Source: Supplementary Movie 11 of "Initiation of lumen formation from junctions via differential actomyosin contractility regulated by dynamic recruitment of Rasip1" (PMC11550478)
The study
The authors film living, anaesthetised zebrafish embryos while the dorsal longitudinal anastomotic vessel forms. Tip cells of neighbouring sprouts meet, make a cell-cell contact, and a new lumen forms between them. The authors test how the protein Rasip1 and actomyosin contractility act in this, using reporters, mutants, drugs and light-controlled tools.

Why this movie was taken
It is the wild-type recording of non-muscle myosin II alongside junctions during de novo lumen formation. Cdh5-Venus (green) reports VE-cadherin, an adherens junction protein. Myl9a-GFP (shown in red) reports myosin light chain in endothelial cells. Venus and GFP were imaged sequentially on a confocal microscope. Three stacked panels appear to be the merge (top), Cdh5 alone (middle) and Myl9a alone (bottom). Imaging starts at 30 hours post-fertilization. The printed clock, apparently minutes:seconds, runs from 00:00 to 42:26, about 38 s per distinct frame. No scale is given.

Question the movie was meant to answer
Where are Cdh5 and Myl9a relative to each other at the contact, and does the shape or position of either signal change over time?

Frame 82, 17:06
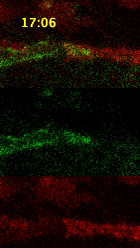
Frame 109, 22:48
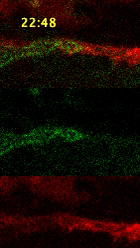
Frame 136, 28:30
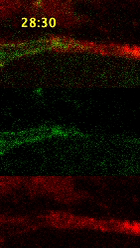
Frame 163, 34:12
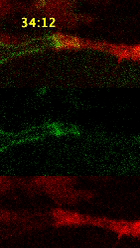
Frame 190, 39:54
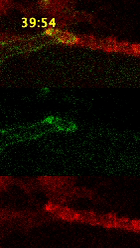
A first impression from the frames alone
Early junctional rings open and collapse in step with a myosin front that alternates between tapered and blunt, until a later ring survives the same state. Seen: a small Cdh5 loop appears at 15:12 and is lost as the Myl9a front becomes broad and blunt (16:28-17:44). A second loop (about 20:54-23:26) sits under a tapered front and closes as the front turns blunt again (26:36-28:30). A third outline opens from about 31:02 and persists although the front is at its most compact and blunt at 32:18-34:12. Known: in other wild-type zebrafish contacts, immature rings collapse with Myl9a enrichment before stable pockets form. Inference: pulses of actomyosin may reset early rings, and the last ring has passed a point where myosin over the contact no longer closes it. What changes at that point, such as junction anchoring, apical identity or fusion with the neighbour, is unexplained. Only two collapses are seen, noise is high, and tilt or a thicker cell edge could mimic the pattern.

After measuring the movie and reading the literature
Early vessel contacts widen, narrow, and widen again
Where two zebrafish vessel tips meet, the young junction widens, probably into a small ring, and narrows again before a lasting ring forms, as the same laboratory has already published; in this one movie the narrowing does not measurably follow the shape of the myosin front.

When tip cells of two zebrafish sprouts meet, their junction starts as a patch and opens into a ring that will enclose the new lumen. The first reader proposed that two early rings collapsed as the myosin front alternated from tapered to blunt, and that a third survived the same myosin state.

The myosin link was tested and failed in the one contact available. Closed phases differed from open ones by only 0.63 px in front width (p 0.48) and 0.13 in relative Myl9a at the contact (p 0.16), with overlapping frames. Frame by frame, ring score did not follow front width, and no lag was convincing. A coupling of 0.6 would have been detected in simulation, but measurement noise and only two cycles leave weak coupling open. No z-stack or myosin perturbation is available.

The ring part is probably real. The movie has 68 distinct frames without splices. Against filled patches carrying the movie's own noise, a small loop stands out at 15:12-16:28 and another within 20:54-23:26, with low scores between and after. The loops are a few pixels high, and the ring detector gave one false positive on the compact early patch. Tilt cannot be excluded.

Other wild-type contacts support reversible shape change but not more. In 3 of 3 measured (two in Movie 2, one in Movie 3), the junction widens, narrows and widens lastingly. In one, the early widening looks ring-like by eye, but no contact has a measured hollow centre before it narrows. The noise surrogate tried on these widths was unsuitable, so they rest on direct measurement only.

The third ring did not simply survive. It was visible from 29:08 while the front was broadening, and its clear centre was lost at 32:18-34:12 and 37:22-39:54, although an outline persisted in averages.

The source paper presents this recording as a one-way series, as does its Myl9b supplement. Its Fig. 1B hints at a regression in Movie 2 but skips the narrow interval. It reports transient rings in rasip1 mutants. The same laboratory's companion paper settles novelty: wild-type immature rings form transiently and collapse with Myl9a enrichment before stable pockets form, and persist in krit1 mutants lacking that enrichment.

I conclude that this is most likely a known behaviour which the movie's own figure omits. Two rounds in one contact may be a small addition; the alternating front and resistant late ring are not supported. Raw z-stacks from many contacts and timed RhoA activation would test them.

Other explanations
1. Noise, tilt or projection of one remodelling patch makes the early loops (30%). For: loops last 1-3 frames and are 3-5 px in half-height; one detector false positive; no z-stack; no proven hollow before narrowing in 3 of 3 other contacts. Against: both detectors exceed noise surrogates, and the loop in Movie 2 left is visible in two colours. Tilt would move both colours together, so it stays open.
2. Ring changes do not depend on myosin, or front shape reflects process thickness and migration (about 50% for the coupling; can be true together with transient rings). For: null correlations; loop 3 appears at 29:08-31:40 while the front widens from 6.4 to 9.8 px. Ring score falls with thickness of the whole process (detrended rho -0.62 early, -0.44 overall), but this is one of many post hoc tests with few independent shifts. Against: slightly higher contact Myl9a at both closures (not significant) and the published association.
3. The late ring is protected by a new state (8%). For: contact Myl9a is highest (1.20-1.34) while an outline is generally present. Against: its closed centre is lost twice; it is larger; published myosin relocates to the ring border, so high contact Myl9a need not be closing force.
4. Bleed-through between GFP and Venus makes apparent covariation (minor). For: overlapping spectra. Against: the Cdh5-poor proximal process is bright only in the Myl9a panel.

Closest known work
PMC11564304 (opened; Yin et al., Angiogenesis 2024, same group and reporter lines). Same: wild-type initial contacts show 'the transient establishment and subsequent collapse of immature junctional rings before the formation of stable luminal pockets', with increased Myl9a enrichment (its Fig. 5A; text and legend read, images not seen). Also oscillating ring area, Myl9a pulses, and immature rings persisting in krit1 mutants. Differs: in the passages read it does not count two rounds in one contact, describe a tapered/blunt front, or propose a resistant later ring. What is left as new: only the possible two rounds in one contact; the front-shape link and the resistant ring are not supported here.

PMC11550478 (opened, source paper): Myl9a relocation at the patch-to-ring transition; temporary rings in rasip1 mutants.

PMC8380458 (opened): wild-type patch-to-ring; collapsed rings in about 34% of rasip1-mutant anastomoses.

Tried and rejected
Automatic tracking of front and Cdh5 tip failed in late frames; regions were interpolated from hand-checked points.
Closed-hole detection alone was fragile between single frames, so a ring template and three-frame averages were added.
Front width, height, rise distance, front/thickness ratio and contact Myl9a gave no robust relation to ring score.
Surrogates for width in Movie 2 were broadened by their own smoothing and exceed the real widths, so they are not a valid null; the width changes there have no noise test.
My first reading of Movie 2 as a ring that closes was narrowed to widening and narrowing, because side/core stays below 1 in the early phase.
Movies 12 and 13 are a mutant and an older ring and do not test the coupling; Movie 1 is too coarse in time.

